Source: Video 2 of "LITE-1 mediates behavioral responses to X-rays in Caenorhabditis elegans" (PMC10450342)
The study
The authors expose C. elegans to X-rays, film their behaviour, and test whether the UV-photoreceptor proteins LITE-1 and GUR-3 play a role in any response. They compare wild type with strains mutant for lite-1, gur-3 or both, at sham and 1 Gy/s X-ray stimulation.

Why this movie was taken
It is the example for the gur-3(ok2245) X strain, which has a loss-of-function mutation in GUR-3. One adult hermaphrodite (the target, at the centre in the first frame) crawls on an agar plate with a bacterial lawn. It is filmed with white LED back lighting before, during and after a focused X-ray pulse at 1 Gy/s. There is no fluorescent marker. The caption says a red circle shows the beam position; it is not visible in the first or last frame. The beam is about 0.85 mm wide at the agar. The protocol is 30 s baseline, a 10 s pulse and 10 s after; the stage could be moved to recentre the worm before the pulse. No clock or scale bar is visible in the first or last frame.

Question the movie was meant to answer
Does the movement of a worm lacking functional GUR-3 change when the X-ray beam is on, and if so how and when?

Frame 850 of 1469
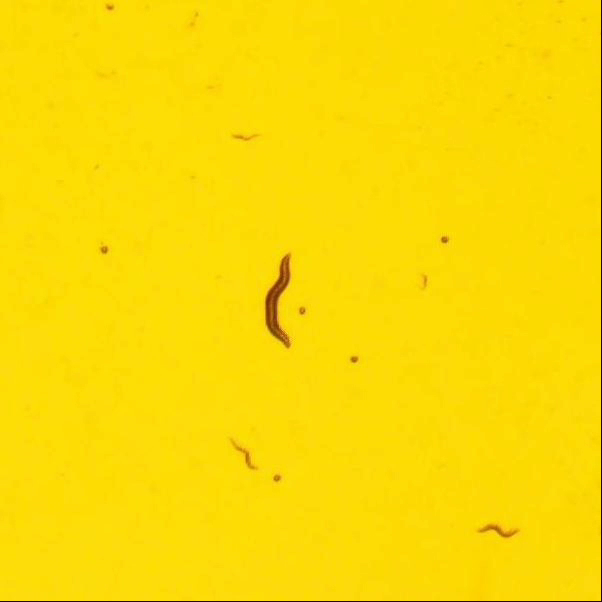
The target is an adult hermaphrodite whose body-wall muscles contract alternately on its dorsal and ventral sides, sending bends along the body to push it over the agar. Ventral-cord motor neurons drive these muscles; in other work, premotor interneurons such as AVB favour forward crawling and AVA favours reversal. Light avoidance in *C. elegans* depends largely on LITE-1, a gustatory-receptor-related protein. Earlier work placed its action in head sensory neurons such as ASJ, ASK and ASH; a later study finds that the interneuron AVG, which runs along the ventral cord, is the main site for light-evoked escape, with smaller roles for PVT, ASK and touch neurons [PMC12135013]. GUR-3, its relative, is confined to the pharyngeal I2 and I4 neurons [PMC9521893]; in I2 it senses light and hydrogen peroxide and helps inhibit feeding. This strain lacks functional GUR-3 but should retain LITE-1, so the pulse tests whether X-rays, or the reactive oxygen species they generate, can still change locomotion without GUR-3.

The adult now holds a shallow S-shaped posture, consistent with ordinary crawling, with no tight coil or deep turn. Its finely tapered end is probably the tail and the blunter end the head. One frame cannot give direction or speed. Smaller worms, probably larvae, and egg-like bodies lie nearby. No beam marker is visible; if the movie spans the 50 s protocol evenly, this is about 29 s, late baseline.

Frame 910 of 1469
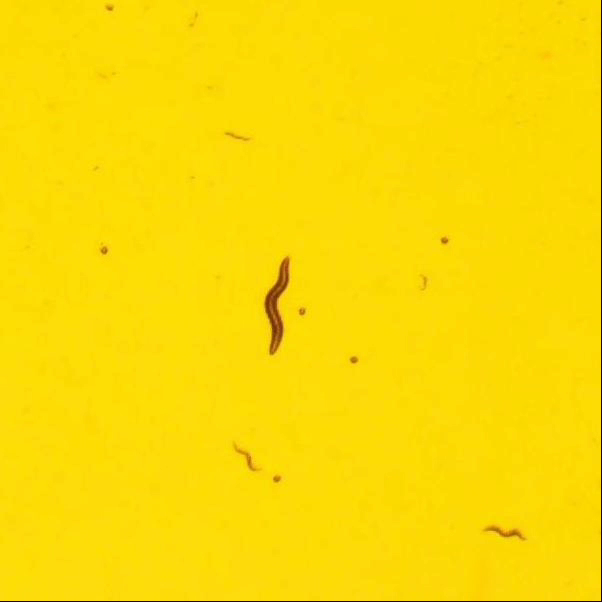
The adult creeps forward while its head sweeps from one side to the other, a slow, exploratory movement typical of worms on food. The blunter end first hooks across to the opposite side, then partly unbends and reaches ahead. The tapered end follows by only a few percent of a body length, while the midbody bend stays almost in place. This supports the earlier guess that the blunter end is the head.

Head and neck muscles probably make the sweep, and the new bend behind the head suggests that their contraction is being passed to the body muscles. In other work, neck motor neurons such as SMD and RMD drive head bending, and B-type motor neurons carry bends backward during forward crawling.

With even timing this spans about 29 to 31 s. No beam marker appears, so this is the last of the baseline, and spontaneous foraging explains the sweep. The worm shows no reversal or burst of speed; it slides forward at only about 0.02 body lengths per second, which sets the pace against which any change during the pulse must be judged.

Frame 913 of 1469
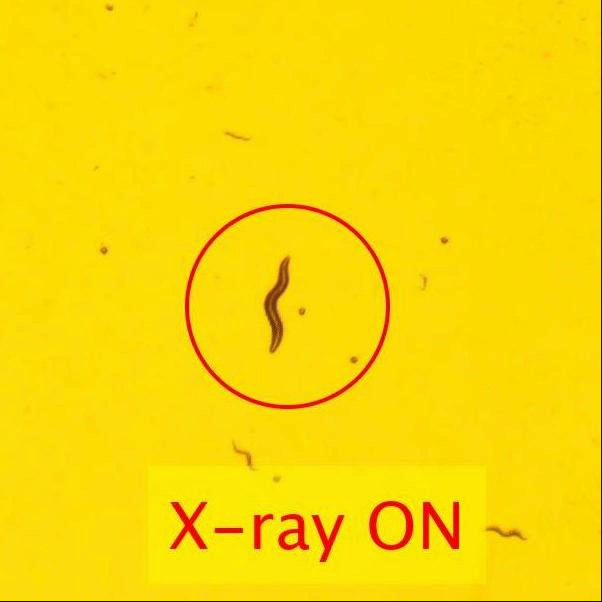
The X-ray pulse has just begun, and the worm's whole body lies inside the marked ring, including the head sensory neurons and the ventral cord, where other work places LITE-1 [PMC12135013]. Its S-shaped posture barely changes, but the presumed head end draws back toward the midbody by about 2% of body length while the opposite end moves little. The midbody also slips back by about 1%, so this looks more like the first step of backing, with body-wall muscles shifting toward the A-type motor neurons used in reversal, than a head flexion alone, although shifts this small are hard to tell apart.

With even timing only about 0.1 s has passed, or roughly 0.1 Gy at most, so the pullback may simply continue movement begun before onset. A small worm outside the ring also rebends, showing that spontaneous movement occurs on this timescale. If the ring were 0.85 mm wide, this adult would be only about 0.4 mm long and the smallest larva nearby about 0.1 mm, shorter than any hatchling, so the ring is not to scale and the true beam probably covers less of the body.

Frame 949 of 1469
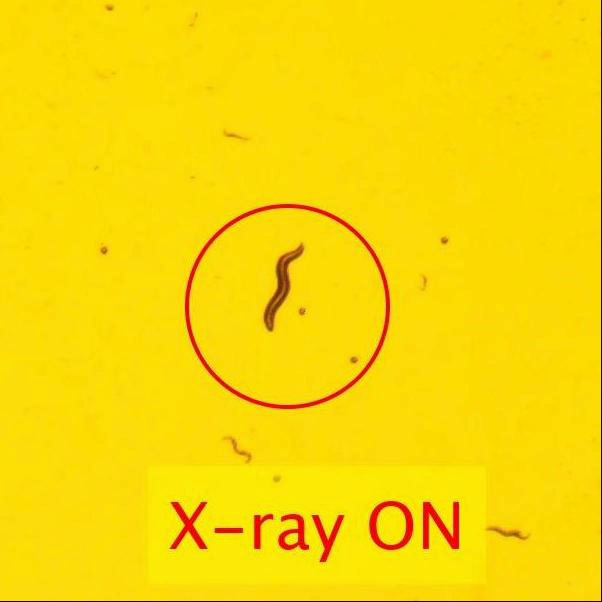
The adult has switched to backing. Its tapered, presumed tail end now leads steadily, while the blunter, presumed head end is drawn in behind and hooks briefly to one side before straightening. The bends stay almost fixed on the agar as the body slides through them, so relative to the body they travel from tail to head, opposite to forward crawling. This strengthens the previous note's suggestion that the pullback was the first step of a reversal.

The ends move roughly a fifth of a body length in about 1.2 s with even timing, a steady retreat without a burst. In other work, AVA and related interneurons drive reversals through A-type motor neurons. If X-rays triggered this one, GUR-3 is not required; LITE-1, perhaps acting through radiation-generated oxidants, is a candidate. The retreat began so close to onset that a spontaneous reversal remains possible, and a small worm outside the ring also moves.

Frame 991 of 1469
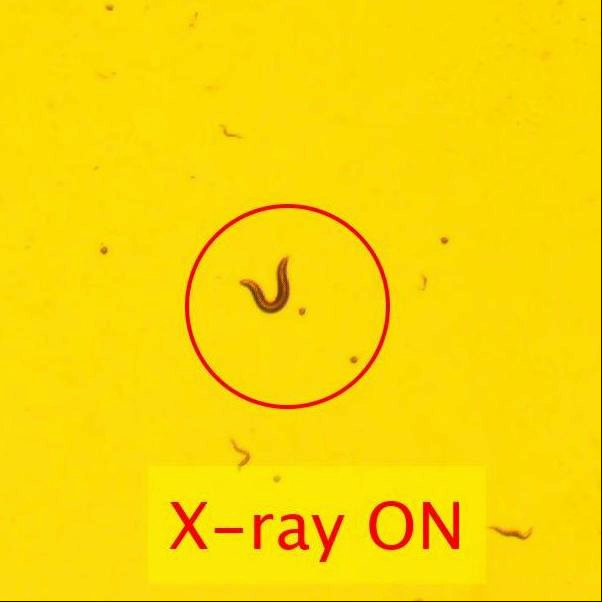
The adult ends its reversal and swings into a deep turn, setting off forward on a new course. Backing persists only briefly, about 0.3 s, then the head bends sharply to one side, curls into a hook and reaches outward, leaving the body U-shaped. The tapered end, which had been leading, is now drawn along behind, which further supports the head-tail assignment. The head swings through about 150° at the height of the hook, without touching the body, and then opens out to roughly a right angle from its earlier heading, so this is an open, omega-like turn.

In other work, reversal-to-turn transitions involve AVA activity giving way to AVB, while SMD and RIV motor neurons help make the deep head bend, usually ventral [PMC3614513]; the side cannot be told here. B-type motor neurons probably now carry that bend backward.

With even timing, this is about 2.7 s into the pulse, or at most about 2.7 Gy. Backing then turning is a typical escape sequence, strengthening the case for a response without GUR-3, but spontaneous reversals often end this way too.

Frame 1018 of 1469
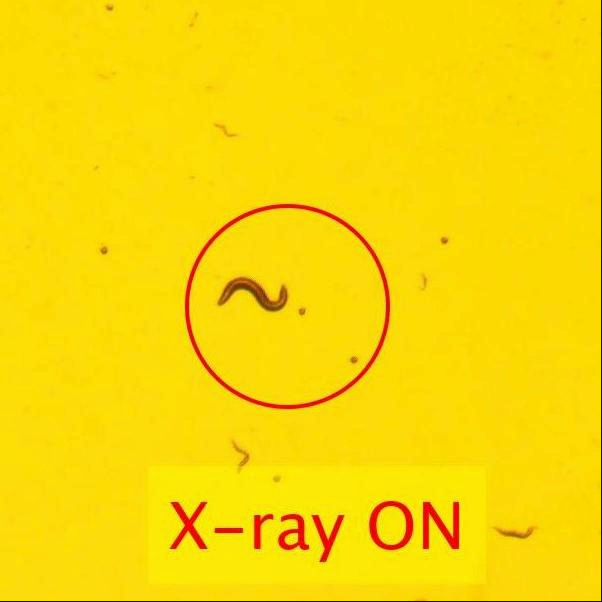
The adult has completed its turn and now runs forward, restoring the travelling body wave while still in the marked beam. The head extends outward, then bends toward the opposite side, making a new arch behind it. The deep turning bend stays nearly fixed on the agar as the trunk slides through it and the tail follows, so this bend now lies in the rear half of the body. This backward passage along the body supports the earlier proposal that B-type motor neurons, probably under AVB drive, have taken over.

The tail advances by about 0.3 of a body length in roughly 0.9 s with even timing, about twice the pace of the earlier retreat and more than ten times the slow baseline creep. This is the clearest change in locomotor state so far, about 3.6 s into the pulse. Sustained arousal through LITE-1 or another damage-sensing route could explain it without GUR-3, but a spontaneous run after a turn remains possible, and small worms outside the ring also crawl.

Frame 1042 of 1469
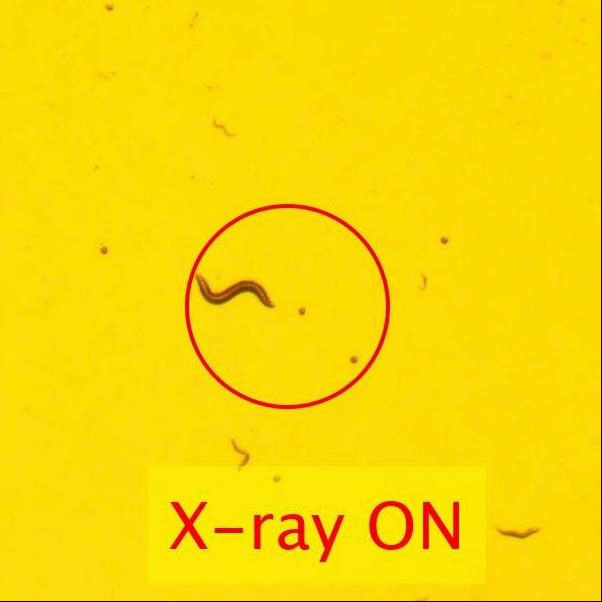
The adult keeps running forward, and a full travelling wave has now carried the turning bend off its tail. The head first lifts out of its downward reach, then bends to the side opposite its last bend, making a new trough in the neck. The arch that formed last time stays almost fixed on the agar as the trunk slides through it. The tail follows this track, advancing about a quarter of a body length in roughly 0.8 s with even timing. This is close to the last interval's pace, as expected if B-type motor neurons are still driving the muscles.

Advance seems to stall in the final 0.1 s, but the movie's frames are unevenly spaced in time, so this is weak evidence for a hesitation.

The head now nears the ring's edge, about 4.4 s into the pulse. If the adult is about 1 mm long, a true 0.85 mm beam would be less than half the ring's width; centred in the ring, it would now reach only about the rear third of the body, so the head may already have escaped exposure. A spontaneous run remains possible.

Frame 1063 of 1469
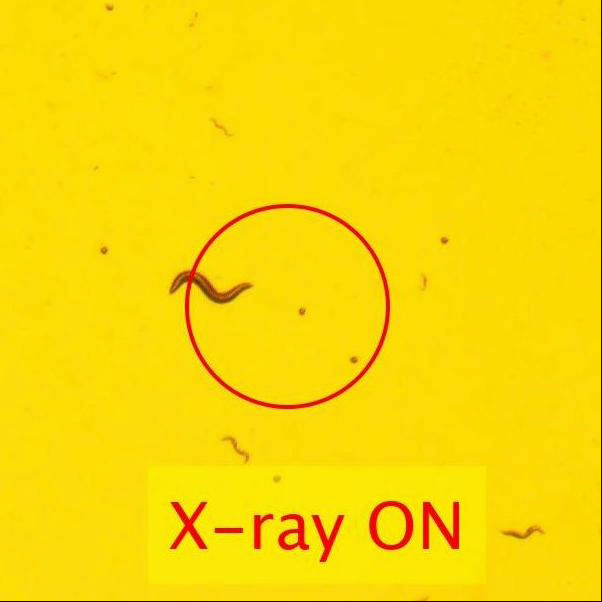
The adult carries its forward run across the edge of the marked beam, its head now outside while the mid- and hindbody remain within the ring. The head reaches past the edge, then bends toward the opposite side, making a new arch in the neck. The previous neck trough stays almost fixed on the agar as the trunk slides through it, while the older arch now lies at the tail. The tail advances roughly 0.3 of a body length in about 0.7 s with even timing, the fastest pace so far, so the apparent stall was not the start of a reversal.

Undiminished drive from B-type motor neurons probably sustains the wave. At about 5.2 s, the head sensory neurons are outside the ring, but the ventral-cord process of AVG, the main LITE-1 site for light escape in other work [PMC12135013], would still lie partly within it. If the beam is truly 0.85 mm wide, centred in the ring, and the worm about 1 mm long, only the tail tip may still be near its edge. Persistent arousal after exposure without GUR-3 is plausible, but a spontaneous run would also carry the worm out. Small unexposed worms also keep undulating.

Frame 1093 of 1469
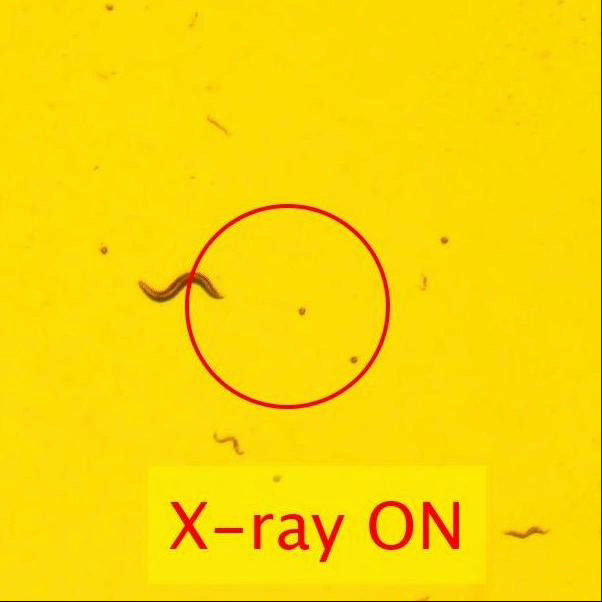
The adult keeps running forward in the same direction, and one more half-cycle of its body wave carries its front half outside the marked ring. Its head extends, then flexes to the opposite side, making a new trough behind the head. The former neck arch stays nearly fixed on the agar and now lies at midbody, while the older trough has passed to the tail tip. Head motor neurons and B-type motor neurons probably keep supplying this rhythm.

The tail advances about 0.3 of a body length in roughly 1 s with even timing, steadily but somewhat slower than last time. Drive may be easing, though one half-cycle is too short to tell. If the worm is about 1 mm long, this is near 0.3 mm/s, brisk for a worm on food.

About 6 s into the pulse, a centred 0.85 mm beam would no longer reach even the tail. Continued running would then reflect a persistent motor state rather than ongoing exposure, but spontaneous roaming remains possible; a small worm outside the ring also advances.

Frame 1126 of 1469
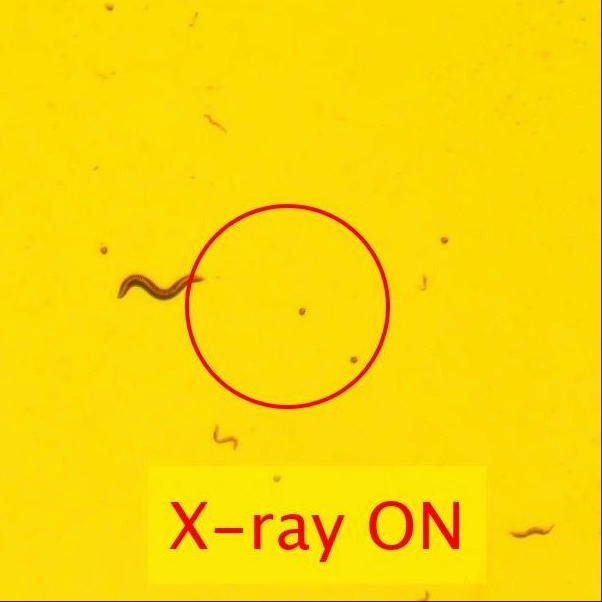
The adult keeps running forward, and another half-cycle of its body wave leaves only the tapered tail inside the marked ring. The head lifts and reaches outward, then flexes to the opposite side, making a new arch in the neck. The previous trough stays nearly fixed on the agar as the trunk slides through it and now lies at midbody, while the old arch flattens out along the tail. Bends therefore still pass from head to tail, as B-type motor neurons would drive them, with no reversal or deep turn.

The tail advances about a quarter of a body length in roughly 1.1 s with even timing, so over two intervals the pace has fallen by nearly half from its peak near the ring's edge. This supports the earlier hint that drive is easing, perhaps because arousal fades once the worm has left the true beam, though ordinary pace variation or slowing on food would look the same. About 7.3 s into the pulse, the run has outlasted likely exposure by a second or more. Small worms outside the ring keep undulating.

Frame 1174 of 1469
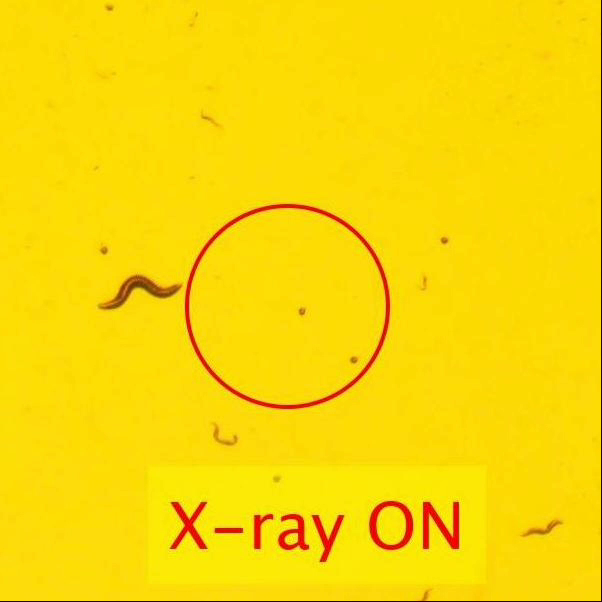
The adult clears the marked beam completely while the pulse is still on, and its forward run now slows markedly. The head first bends more deeply into its downward reach, then extends outward and begins a shallow new trough behind it. The neck arch stays nearly fixed on the agar and now lies close to midbody, so the wave still passes from head to tail, with no reversal or turn.

With even timing, the tail advances about 0.2 of a body length in 1.6 s, mostly in the first half; over the last 0.5 s both ends only creep. The average pace is about a third of the peak, which strengthens the earlier hint of easing. AVB and B-type motor neuron drive is probably falling as arousal wanes without further exposure, but resuming feeding-related slow crawling on the lawn, or a brief pause, fits equally well. At about 8.9 s, slowing before the beam switches off would not be a response to its offset. Small worms outside the ring keep bending.

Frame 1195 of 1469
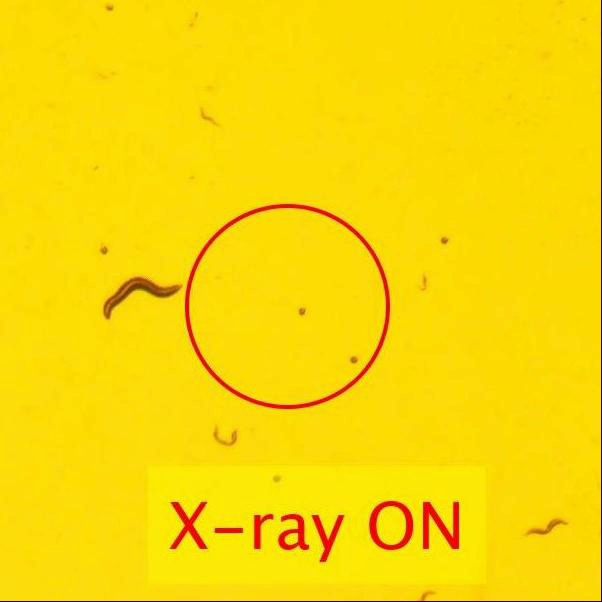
The adult stops its run and casts its head sideways while the rest of the body stays parked. The head swings steadily through roughly 60-70°, from reaching outward to pointing sharply to one side, and undoes the shallow neck trough that had just begun. That trough is therefore not passed back along the body: the midbody arch barely shifts and the tail does not measurably advance in about 0.7 s with even timing.

Head and neck muscles, probably driven by SMD and RMD motor neurons, now seem uncoupled from the B-type motor neurons that propagated earlier bends. This carries the slowing through to a pause. The head cast may be local exploration on the lawn, or the start of a reorientation or reversal, but no backing is visible yet.

The X-ray label is still on at about 9.6 s, so the pause precedes beam offset. With the whole worm outside the ring, fading arousal or spontaneous pausing both fit. Small worms outside keep bending and crawling.

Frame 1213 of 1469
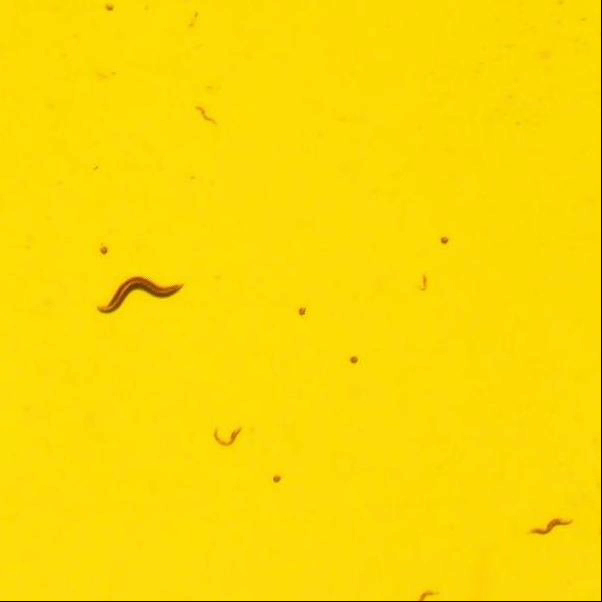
The adult stays parked and swings its head back once the X-ray pulse has ended, so the previous sideways cast was not the start of a turn. The head returns through nearly 80°, from pointing sharply aside to reaching outward, and a shallow trough reappears just behind it. The midbody arch hardly shifts, and the tail slips by at most 1-2% of body length, too little to call a reversal.

SMD and RMD motor neurons are probably alternating contraction of opposing head muscles while AVB and B-type drive to the trunk stays low. In other work, such head casting on food accompanies local exploration, which now looks more likely than a new escape.

The marker and label vanish at the very start of this interval, about 9.7 s after they appeared with even timing, close to the 10 s pulse. The return swing begins only about 0.1 s later, so it does follow offset; but the body was already outside the ring and the head already casting, so it need not be an offset response. Small worms elsewhere keep rebending and crawling.

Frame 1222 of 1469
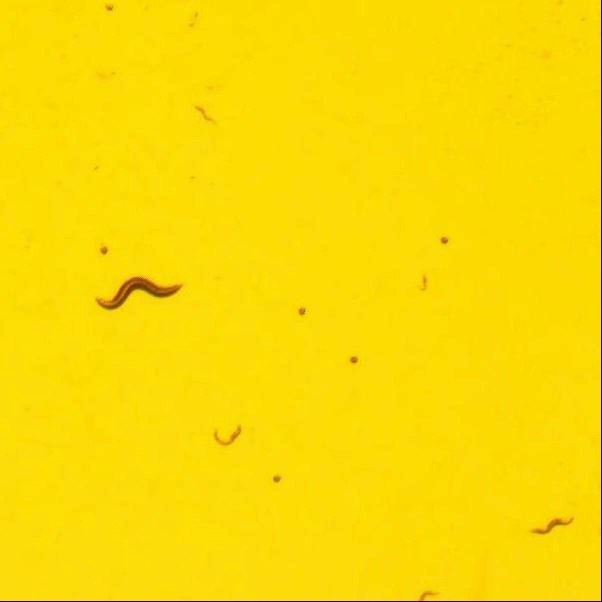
The paused adult carries its head swing past straight ahead to the opposite side, so head-muscle contraction is still alternating after the pulse ends. The head tip lifts by roughly 8-9% of body length in about 0.3 s with even timing, and the trough behind it deepens and sits slightly farther back. The midbody arch hardly shifts and the tail moves by no more than 1-2%, so there is no reversal, nor a clear return to running.

The deepening neck bend could be the first half-cycle of a new forward wave, with B-type motor neurons beginning to pick it up. A continued exploratory cast, probably driven by SMD and RMD, fits equally well until the trunk follows.

About 0.8 s after the beam label disappeared, this smoothly continues a swing already under way, so it gives no clear sign of an offset response in this GUR-3-deficient worm. A small worm nearby also rebends one end.

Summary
Sensory neurons and interneurons feed premotor interneurons, which in other work set locomotor direction: AVA favours reversal through A-type motor neurons, AVB favours forward crawling through B-type. Body-wall muscles turn this drive into bends that grip the agar. Times assume even frame spacing.

Through about 31 s of baseline the adult, which lacks functional GUR-3 but should retain LITE-1, crept forward at about 0.02 body lengths per second with slow head sweeps, apart from one slight backing slip early on. It began sliding backward within about 0.1 s of the beam label appearing and backed at about 0.16 body lengths per second. By 2.7 s it had made a deep, open turn onto a course roughly at right angles to the old one. It then ran forward, fastest (about 0.4 body lengths per second) near 5 s, as the head crossed the ring's edge. The run slowed from about 6 s, the whole body was outside the ring by about 8 s, and the trunk was parked by 9.6 s, just before beam offset at about 9.7 s. The head kept swinging. About 2 s after offset the worm backed again for about 2.5 s, made another deep turn and crept off more slowly.

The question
Yes for this worm, with the cause uncertain. Its movement changed while the beam was on: slow creeping (frames 850-910) gave way to reversal (949), a deep turn (991) and a forward run out of the ring (1018-1126), then slowing (1174) and a pause (1195). No comparable run occurred in the baseline or after the pulse. If X-rays caused the sequence, functional GUR-3 is not required for it. In the paper's companion examples, a wild-type worm also ran out of the ring, starting about 2.5-3 s after onset and without reversing first, whereas the lite-1 worm and the gur-3 lite-1 double mutant stayed inside for the whole pulse. That fits a need for LITE-1 rather than GUR-3, but these are single chosen worms with no sham here. The backing began almost at onset, the stage was shifted about 3 s before it, and the same worm reversed and turned again with the beam off, so the reversal may have been spontaneous; the fast run is the better evidence.

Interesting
1. The run slowed and stopped after the worm left the ring, with the pulse still on. Arousal may need continued exposure and fade within seconds. Confidence is low to moderate, since worms often slow on food and the true beam is probably smaller than the ring. Tracking many worms with a beam that follows them, against a fixed beam and sham, would test this.

2. Reversal followed by a deep turn occurred twice, once in the beam and once about 2 s after offset outside the ring, but only the first led to a fast run (about 0.4 against at most about 0.2 body lengths per second). X-rays may raise forward speed more than they trigger reversals; in other work LITE-1 in AVG alone restores most of the light-evoked acceleration [PMC12135013]. Confidence is low, with one event of each kind. Comparing reversal rate and run speed separately across many worms, with AVG-specific rescue of LITE-1, would test it.

3. During the pause the head kept swinging while the trunk stayed parked. Head circuits (SMD, RMD) may stay active as B-type drive falls. The uncoupling is clear over about 1 s; the circuit is a guess. Calcium imaging of SMD, AVB and B-type neurons during pauses would test it.

